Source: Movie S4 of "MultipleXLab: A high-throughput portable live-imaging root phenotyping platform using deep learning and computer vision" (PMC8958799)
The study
The authors build a low-cost, portable imaging system from a consumer camera with a macro lens on a motorized rail, and expand it to a multi-plate platform for following seed germination and root growth. They also test the single-plate version on living plants and small animals.

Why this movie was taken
It is one of the demonstrations of non-invasive filming of roots and the organisms around them. Tomato (Solanum lycopersicum) plants grow in a mini-rhizotron, a soil-filled clear square Petri dish. A dark nylon mesh (nominal 100 µm) covers the soil and keeps the root visible on its surface; the camera is held horizontally. The caption names the insects as thrips. No fluorescent marker is described; this is ordinary colour imaging. The file includes a wide view and a narrower upright view with a white box, whose meaning is not stated. Frame interval, duration, magnification and scale for this movie are not given.

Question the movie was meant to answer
Can the system resolve small insects on a living root, and what do they do there?

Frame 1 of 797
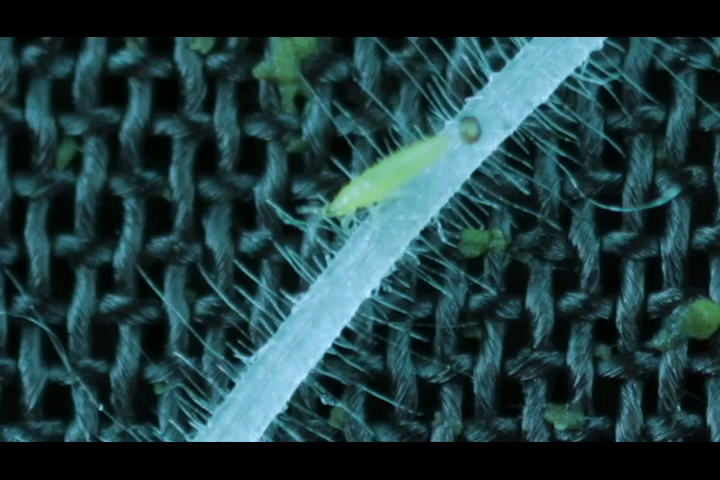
This is a tomato root with an insect, named in the caption as a thrips, standing on it. The root bears dense root hairs on both flanks, so this is its differentiated, absorptive zone, behind the elongating tip. Each hair is an outgrowth of one epidermal cell and enlarges the surface for taking up water and ions. The mesh holds the root at the soil surface, and the clumps on its threads are probably algae or similar growth.

The insect has a slender, pale body without visible wings, which fits a larva. Its head, antennae and legs appear to be at the end near the root's edge, while the abdomen tapers back over the root to a dark, rounded droplet. Thrips larvae are known to carry hindgut fluid at the abdominal tip, and in some species it contains alarm pheromone, so this is probably excreta, though a separate object behind the insect would look similar.

Thrips feed by piercing cells with a single mandible and sucking out their contents through maxillary stylets. Many species feed on shoots and enter soil mainly to pupate. The movie can test whether this one feeds, rests or merely passes through. For now the root surface shows no obvious wound, and one still cannot establish feeding.

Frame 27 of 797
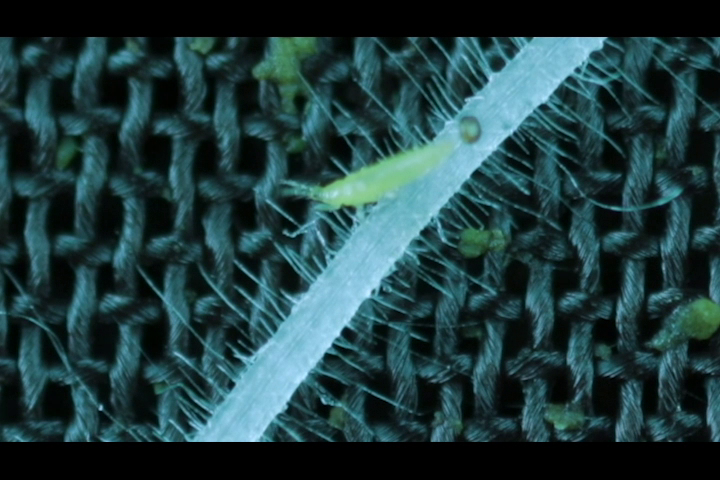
The thrips is turning and probing its surroundings rather than walking away. Its front end swings about ten degrees off the root's flank and out over the mesh, mostly in the first part of the interval, while the tip of its abdomen stays near the droplet, so the body pivots about its rear. The legs nearer the middle of the body keep hold at the root's edge, and one front leg reaches out among the root hairs, changing its bend as if testing for a foothold.

The antennae, now clearly spread ahead of the head, shift direction as the insect turns. In thrips they carry touch and chemical receptors, so it is probably sampling odours and surfaces before choosing a path.

With the head beyond the root's edge, the mouth cone is not against the main root surface, which argues against feeding there now, though a root hair could still be within reach. The abdominal tip shifts slightly from side to side during the turn while the droplet stays fixed on the root, so the two are probably not joined.

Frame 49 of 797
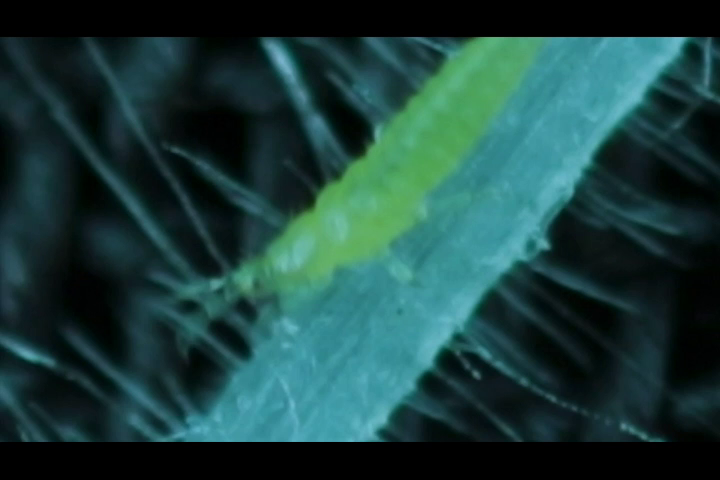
The thrips first probes from a firm foothold, then edges outward over the mesh, and is next seen back along the root. Early on, one leg stays braced at the root's edge while a foreleg unfolds and reaches outward and the antennae shift. The whole body then turns by about ten degrees and moves forward by roughly a tenth of its length, drawing the abdominal tip back from over the root, while a hind leg swings free on the far side. This is a hesitant step rather than a turn on the spot. Thrips feet are known to grip with an inflatable adhesive pad, which may help here, but it is not resolved.

The closer view shows the abdominal tip well clear of the droplet, about two fifths of a body length away compared with a fifth earlier, so the larva also advanced across the cut and left the droplet behind. It may be deposited excreta or an unrelated object. The visible segments and lack of wing pads strengthen the larval reading.

By the latest view, the larva lies along the root's flank with its head among the root hairs. The view changes abruptly, so the path back is unseen. Feeding is now more plausible, but the mouth cone's contact is hidden and no fresh wound is evident.

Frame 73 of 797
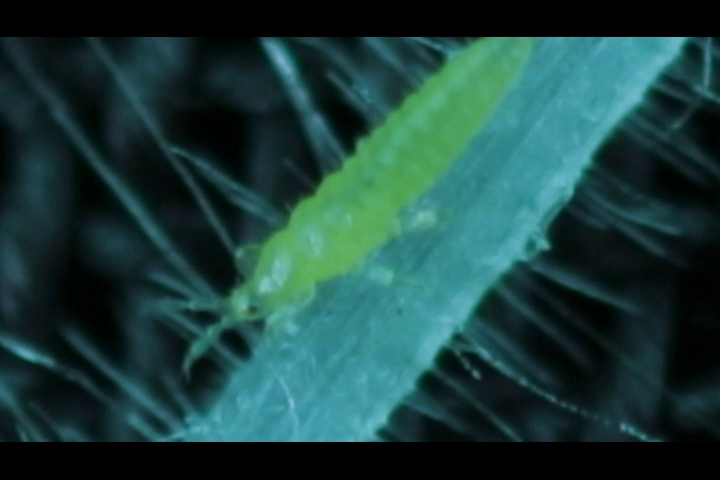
The larva settles into a braced stance on the root's flank and then almost stops moving. Early in the interval it swings its head and thorax in toward the root, and the rear leg on the root side goes from stretched out to drawn in and bent. From then on the feet hold their places on the epidermis, with a front leg bent on each side of the thorax. This wide footing probably steadies the slender body among the hairs.

The antennae are spread in a V and still make small shifts, so the insect is probably sampling its surroundings rather than being inactive. A dark spot on the side of the head is probably one of the small larval eyes.

A stationary, braced posture would suit feeding, but the head does not visibly nod or press down, as thrips often do when piercing cells. The mouth cone remains hidden and the nearby hairs and epidermis look unchanged, so a pause or rest fits equally well.

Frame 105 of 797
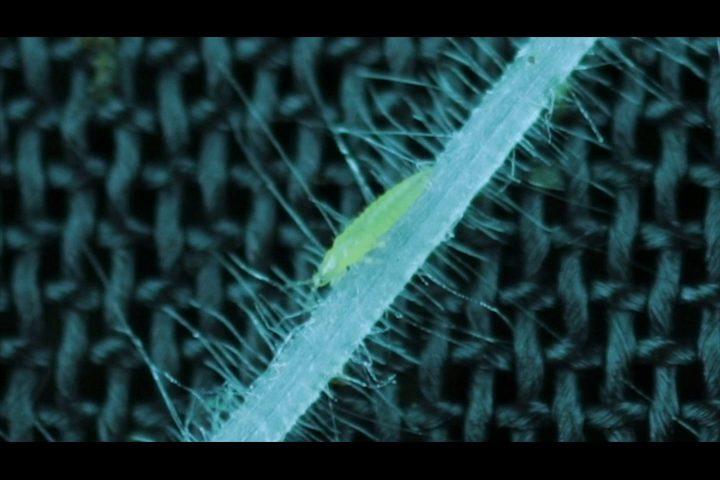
The larva ends its pause with a brief bend of one antenna and then a short crawl forward along the root's flank. While the body and feet hold the same stance, the antenna on the root side curls down and back beneath the head, toward the front feet, and is stretched out again by the next view. The other antenna stays extended, so this is probably the larva wiping the antenna clean with a foreleg, or touching the surface with it, rather than a feeding nod.

The head then angles down along the root, and the whole body follows by roughly a sixth of its length before slowing again. Because the abdominal tip advances too, this is a true step forward rather than a pivot about the rear. The root-side legs change position beneath the thorax, which fits the feet releasing and regripping in turn.

The head now sits low among the hair bases at the root's edge, so the larva is probably inspecting the surface at close range. That posture would bring the mouth cone nearer to epidermal cells, but contact and repeated head nodding are not visible. The hairs stay in place and no feeding scar appears where the larva had paused; the root's paler look is probably a lighting change. Exploration therefore remains better supported than feeding.

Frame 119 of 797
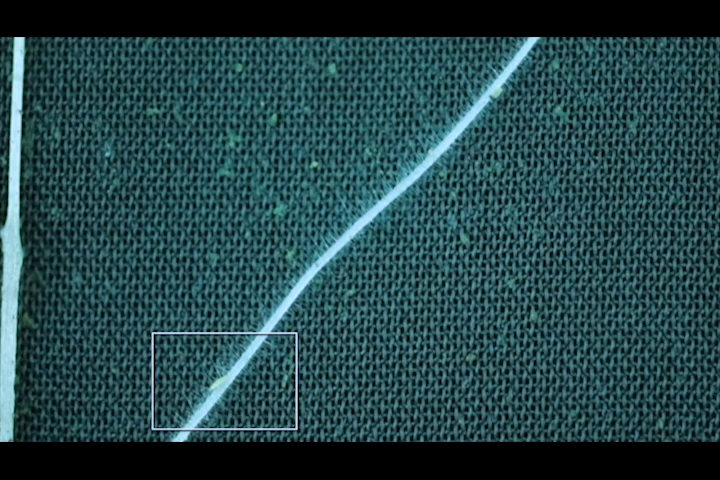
The larva remains on the root's flank and shows no clear walking while the view widens to the surrounding root system. Its body stays within the box at almost the same place on the root. It seems to lie at a slightly wider angle to the root by the end, but the brightening that comes at the same moment washes out the side of the body next to the root, so a small turn is not certain. Its legs and antennae are too small here to settle it.

The wider view puts the larva in context: root hairs fringe most of the visible root and no growing tip is in sight, so it sits on a long stretch of mature, absorptive epidermis. A similar-sized pale body lies against the root further along and does not move. It could be a second resting larva, but also one of the clumps, probably algal, scattered over the mesh.

The root's brightening is shared by the mesh, so it reflects illumination rather than a response to the insect. Feeding cannot be judged at this scale.

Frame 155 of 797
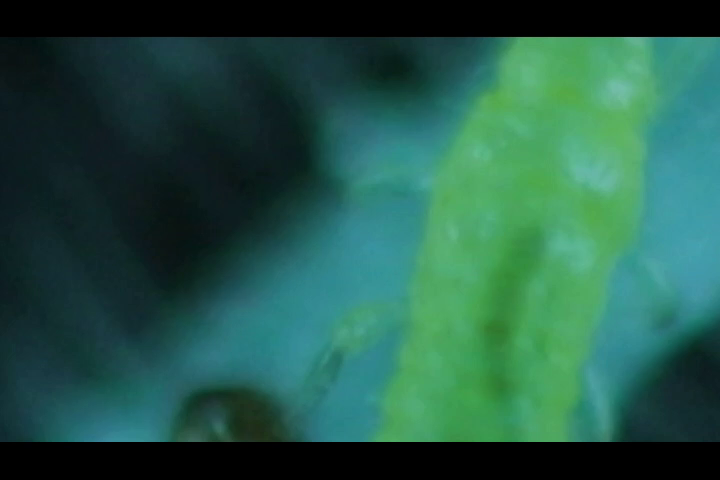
The larva stays put on the root through the rest of the wide view, and so does the similar pale body further along, which still cannot be told apart from a clump. A much closer view then cuts in, probably of the same larva, though the jump hides any movement between the two.

At this magnification the larva's thin cuticle lets its interior show. A dark streak runs along the body's midline, probably food in the midgut, and the paler patches beside it may be fat body, where insects store reserves, although some could be glare. A filled gut would mean the larva has fed, but not when or on what, so it does not show root feeding.

The soft, segmented body shows no wing pads, which supports a larva, and its jointed legs spread onto the epidermis on both sides. A dark, rounded object lies beside one leg. If it is the earlier droplet, it is clearly separate from the abdominal tip, but its identity is uncertain. The mouthparts are out of view.

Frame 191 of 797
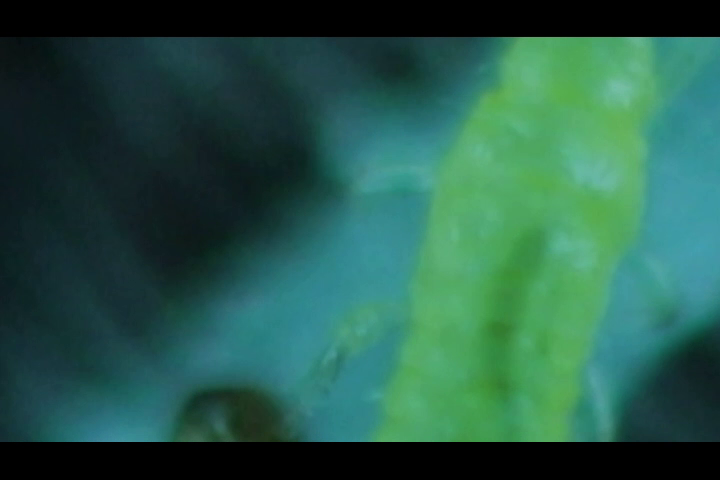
The larva is standing still. Its visible legs keep the same bends and footholds, and its body segments neither lengthen nor shorten as they would in a crawl. The small differences in the sharpness of one leg are no more than focus flicker. The head lies outside the view, so this could be rest, or feeding with the body held still.

The dark midline streak also keeps its length and position. If it is food in the midgut, as seems likely, no contents visibly move along it, and gut contractions would have to be too slight or too slow to show here. Steady gut contents do not rule out feeding, because sap taken up in small amounts need not change the streak.

The dark object by the leg also stays put, and the larva does not react to it. The surface under the feet is smooth, straight-edged and as pale as the root seen earlier, unlike the much darker woven mesh beside it, so the larva is standing on root epidermis.

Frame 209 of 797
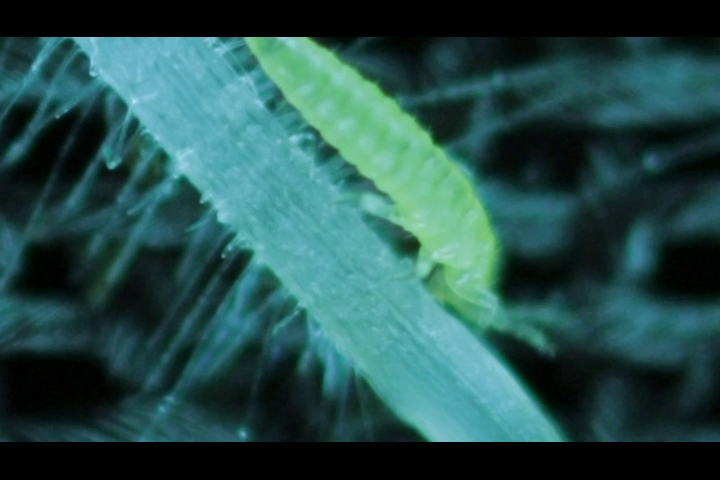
The larva is braced against the root's flank with its head bent down to the epidermis, the most feeding-like posture so far. The view cuts to a sharper, oblique one, so its arrival here is unseen, and it may not be the same individual. Two root-side legs reach to the root and the thorax arches above them. Thrips' mouth cones are known to point down and back beneath the head, so this stance would bring the stylets to the surface cells.

The head is not quite still. Just after the cut the front of the head lies almost against the root; it then lifts, the antennae swing up away from the surface and a gap opens beneath them. At the end it sinks part of the way back. The root and thorax hold still through both changes, so the larva is moving its head from a fixed stance, as it might when probing the epidermis or withdrawing from it. The back of the mouth region is not clearly resolved and no scar shows on the nearby epidermis, whose cells run in lengthwise files. Feeding is plausible, not shown.

Root hairs thin out ahead of the head, leaving smoother epidermis. That could be a younger stretch nearer the tip, with thinner walls, but hairs may simply be hidden or lost there.

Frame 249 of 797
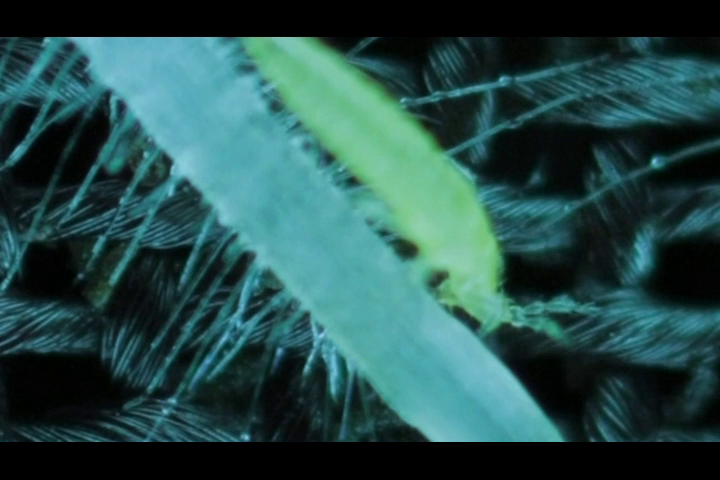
The larva keeps its braced stance and, after one small adjustment, holds its head steady. Early on, the head and antennae rise back from their partly lowered position to the raised one; after that the thorax stays arched, the root-side legs keep their footholds and the head remains at the root's edge. The focus then moves down to the mesh, so the fading body segments and sharpening antennae are not movements.

That depth shift separates the two antennae, which are beaded, jointed and held out beyond the root. A separate, slender, pale limb reaches from beside the front of the head to the root, which is probably a foreleg. The antennae lie deeper than the back, so the head is tilted well down the root's flank. This keeps the mouth cone's contact plausible, but the contact is still hidden and no repeated nodding or fresh scar appears, so rest remains possible.

The hairs also become clear at mesh depth, some crossing far over the threads and carrying small beads, probably water droplets or exudate. Even there, few hairs appear beside the root ahead of the larva. This strengthens the idea of a sparsely haired stretch, though it cannot separate young epidermis from hair loss.

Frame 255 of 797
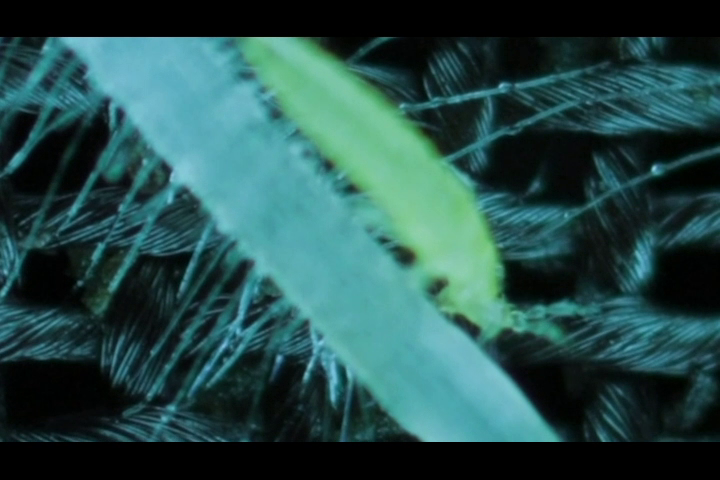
The larva does not visibly move: its arched thorax, root-side footholds and both antennae keep their positions against the root and mesh. The slight softening of the antennae comes from focus passing deeper, not from antennal movement.

Because the antennae blur as the threads sharpen, they are probably held just above the mesh rather than resting on it, ready to sense but not sweeping the surface. The beads on the long root hairs also stay in place, so nothing is tugging those hairs. This brief stillness fits either rest or quiet feeding, and with the mouth cone hidden it does not favour one over the other.

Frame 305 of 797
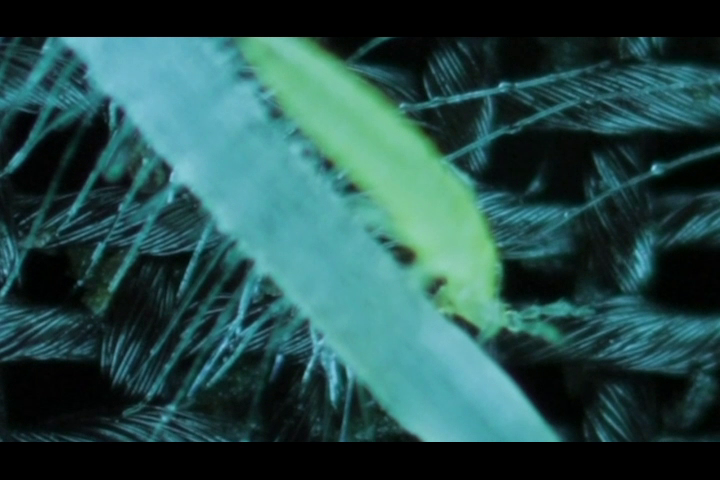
The larva's front end becomes briefly active while the rest of its body stays anchored. Partway through the interval both antennae dip toward the root, the sharper one most, and they are back near their original angle by the next view. The antennal bases seem to dip slightly too, while the root hairs and their beads hold still, so the larva probably tilted its head rather than only flicking its antennae. The sharper antenna also makes smaller up-and-down shifts before and after, so the larva is alert and probably sampling odours or nearby surfaces.

The thorax and root-side footholds hold their places throughout, so this was not the start of a step. A head dip from a braced stance is what a thrips piercing a cell would make, which slightly strengthens the case for feeding. However, only one dip is evident, the mouth cone is still hidden, and the epidermis shows no fresh scar, so a sensory probe or a small adjustment of the head fits equally well.

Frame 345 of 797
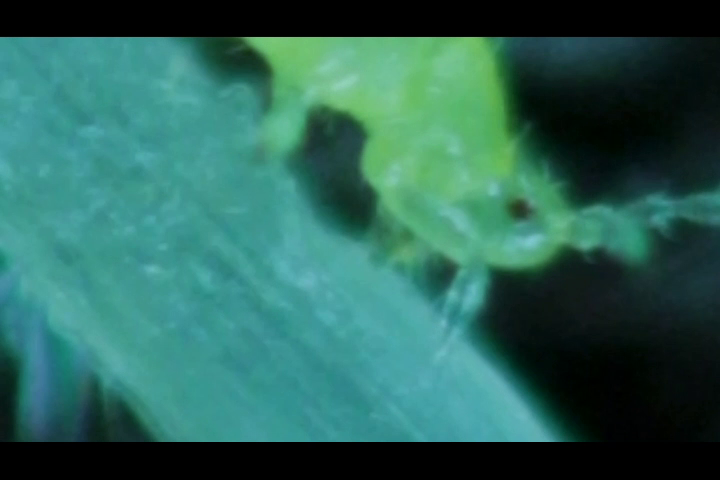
The larva holds a braced stance with the underside of its head turned toward the root, and this closer view gives the first possible look at its mouthparts. A small yellowish projection bridges the gap between the back of the head and the epidermis, just where a thrips' backward-slanting mouth cone should lie. It is blurred, though, and could be part of a leg. A pale foreleg is planted on the root beside the head, and another leg behind it props up the thorax, leaving an open space beneath the body.

The small dark red eye supports the earlier eye-spot reading and a larval stage. Fine bristles around the head probably sense touch, while the antennae point away from the root.

Once the view has cut in, the head, legs and antennae keep their positions. Stillness with the cone against the root would fit sap uptake, but no nodding is seen. The nearby epidermis shows only unchanging bright specks, not a spreading silvery patch of emptied cells, so feeding is more plausible but still unproven.

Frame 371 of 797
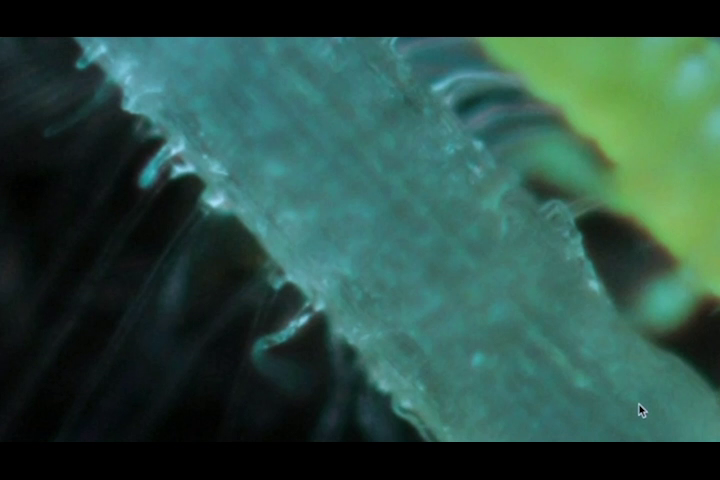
The larva keeps sampling with its antennae while the rest of its body stays braced. The antennae dip and partly recover relative to the eye, while the eye, the thin leg beneath the head and the yellowish projection hardly move. This points to movement of the antennae themselves rather than a head nod. The projection persists in the gap beneath the head, which fits a mouth cone resting on the epidermis but does not show piercing.

A cut then shows a larva, possibly the same one, lying along the root with its tapered abdomen blurred while the hairs beside it are sharp. The abdomen is therefore probably held nearer the camera than those hairs. As the view moves forward, legs appear, reaching toward the root.

Some hairs beside the larva are sharply bent, perhaps by contact with the insect, mesh or glass. Near its legs, the root edge has few visible hairs while the opposite flank still bears long ones. If this is the sparsely haired stretch noted earlier, local loss or hiding explains it better than young epidermis.

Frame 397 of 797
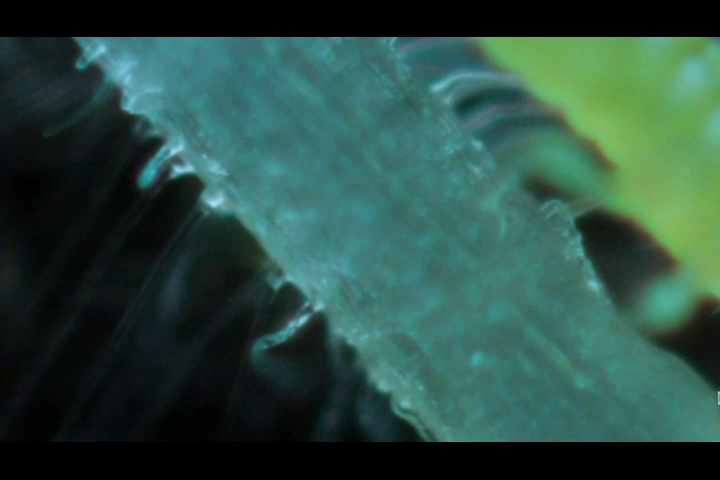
The larva and root show no visible change. The two blurred, stubby projections between the larva's underside and the root, probably legs, keep their places, as do the bent hairs between its body and the root. A thin strand near one of these projections does not tighten or slip, so there is no sign of a step or a tug on the root.

This is real stillness rather than a paused image: a pointer moves across what is clearly a screen recording, but the grain of the picture keeps renewing as it would in live filming. It still says little about rest or feeding, because the head is out of view.

The epidermis keeps its faint lengthwise cell files and scattered bright specks, with no spreading patch of emptied cells. Short, curled hairs also line the flank away from the larva, among long straight ones that lie out of focus. Crumpled or stunted hairs are therefore not confined to the insect's side, which weakens the idea that the larva caused the local loss; drying, ageing or contact with mesh or glass could do the same.

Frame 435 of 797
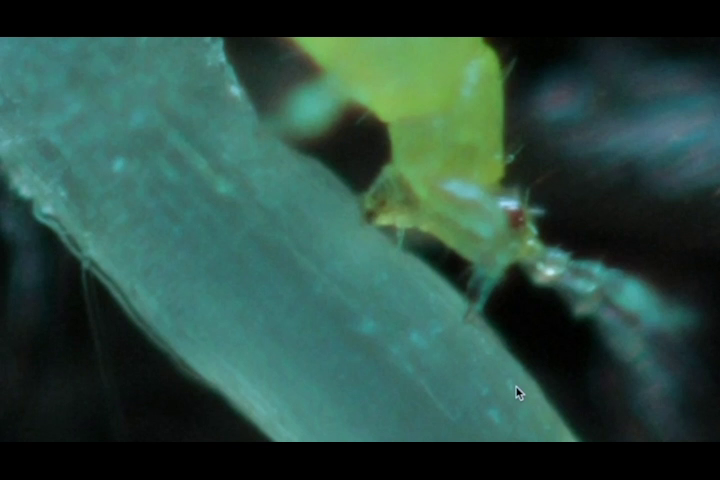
The larva's probable mouth cone now looks planted on the root epidermis, giving the strongest evidence yet for feeding. A triangular, dark-tipped structure slopes back beneath the head to the root surface, which fits a thrips' cone better than a leg. The fine strand just ahead of it is probably a sensory palp. After several views of stillness, the eye and antennal bases dip toward the root and return by the next view, while the cone tip and slender foreleg hold their places. The head therefore rocks about the cone, as it might when driving or adjusting the stylets. One such rock does not prove piercing or sap uptake; no spreading scar is seen.

Hairs also become sparse on the opposite flank near the head, so the earlier preference for local hair loss was premature: this may be younger, less hairy epidermis.

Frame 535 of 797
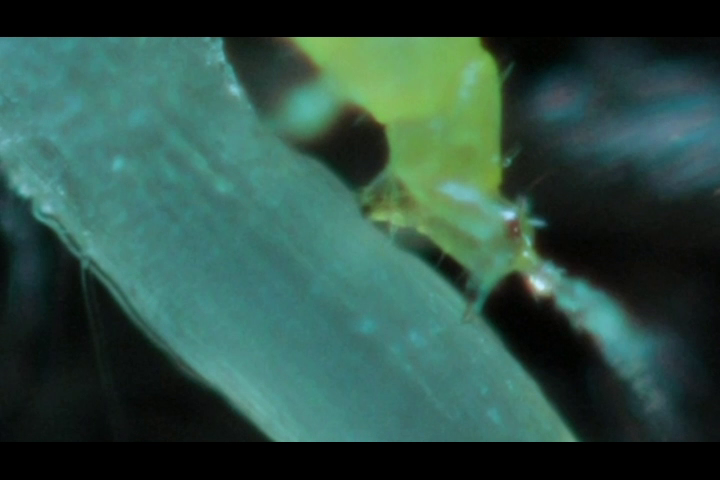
The larva is now rocking its head repeatedly over a planted mouth cone, which makes piercing of the root epidermis the best-supported reading so far. The eye and antennal bases dip toward the root and recover, then dip again about twice as far and recover again. After a quieter spell the head settles lower in small stages and drops into its deepest dip, from which it has risen about halfway by the end, still lower than at the start. The cone base and slender foreleg stay at the root's edge throughout, so the head is moving against nearly fixed contacts rather than the insect stepping. In the deepest dip the gap under the head narrows and the cone looks shorter, as if pressed down or partly telescoped.

In other thrips, such nodding drives the single mandible through a cell wall before the maxillary stylets enter to suck out the contents. That is probably happening here, though the stylets are not resolved and no emptied, silvery cells appear nearby, so sap uptake is still unshown. The antennae swing down with the head, so their dips need not be separate sampling. The earlier caution about a single rock can be relaxed.

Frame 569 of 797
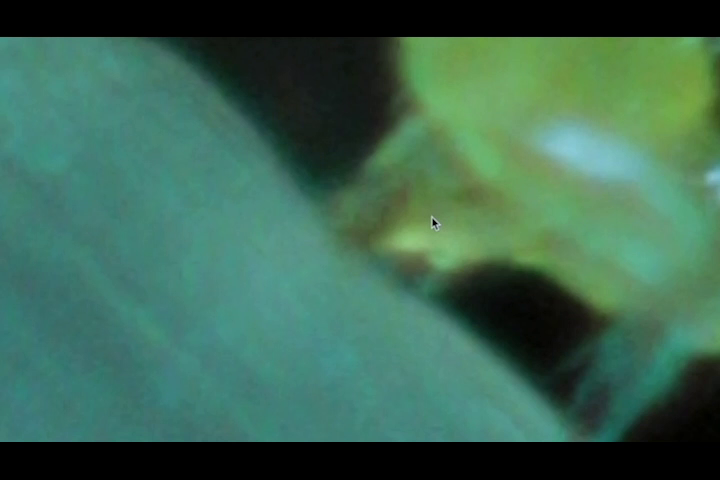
The larva keeps its head lowered over the planted mouth cone but adds no clear new rock: the eye and antennal bases shift only slightly, and the thorax makes no step. In other thrips, nodding pierces the cell wall and a quieter phase of sap uptake can follow. This pause would fit that sequence, but also simple rest.

The view then enlarges the cone. Broad beneath the head, it narrows to a dark tip that meets the epidermis with no visible gap, as expected of a cone guiding the stylets into one or a few cells. Small, pale projections at its forward edge are probably palps touching the root. The stylets stay unresolved, no fluid is seen moving, and the adjoining epidermis shows no emptied patch, so ingestion remains unproven.

The slender limb planted on the root ahead of the cone is best read as a foreleg folded alongside the head, because both antennae have been seen reaching out beyond the head at the same time. It probably steadies the head while the mouthparts work.

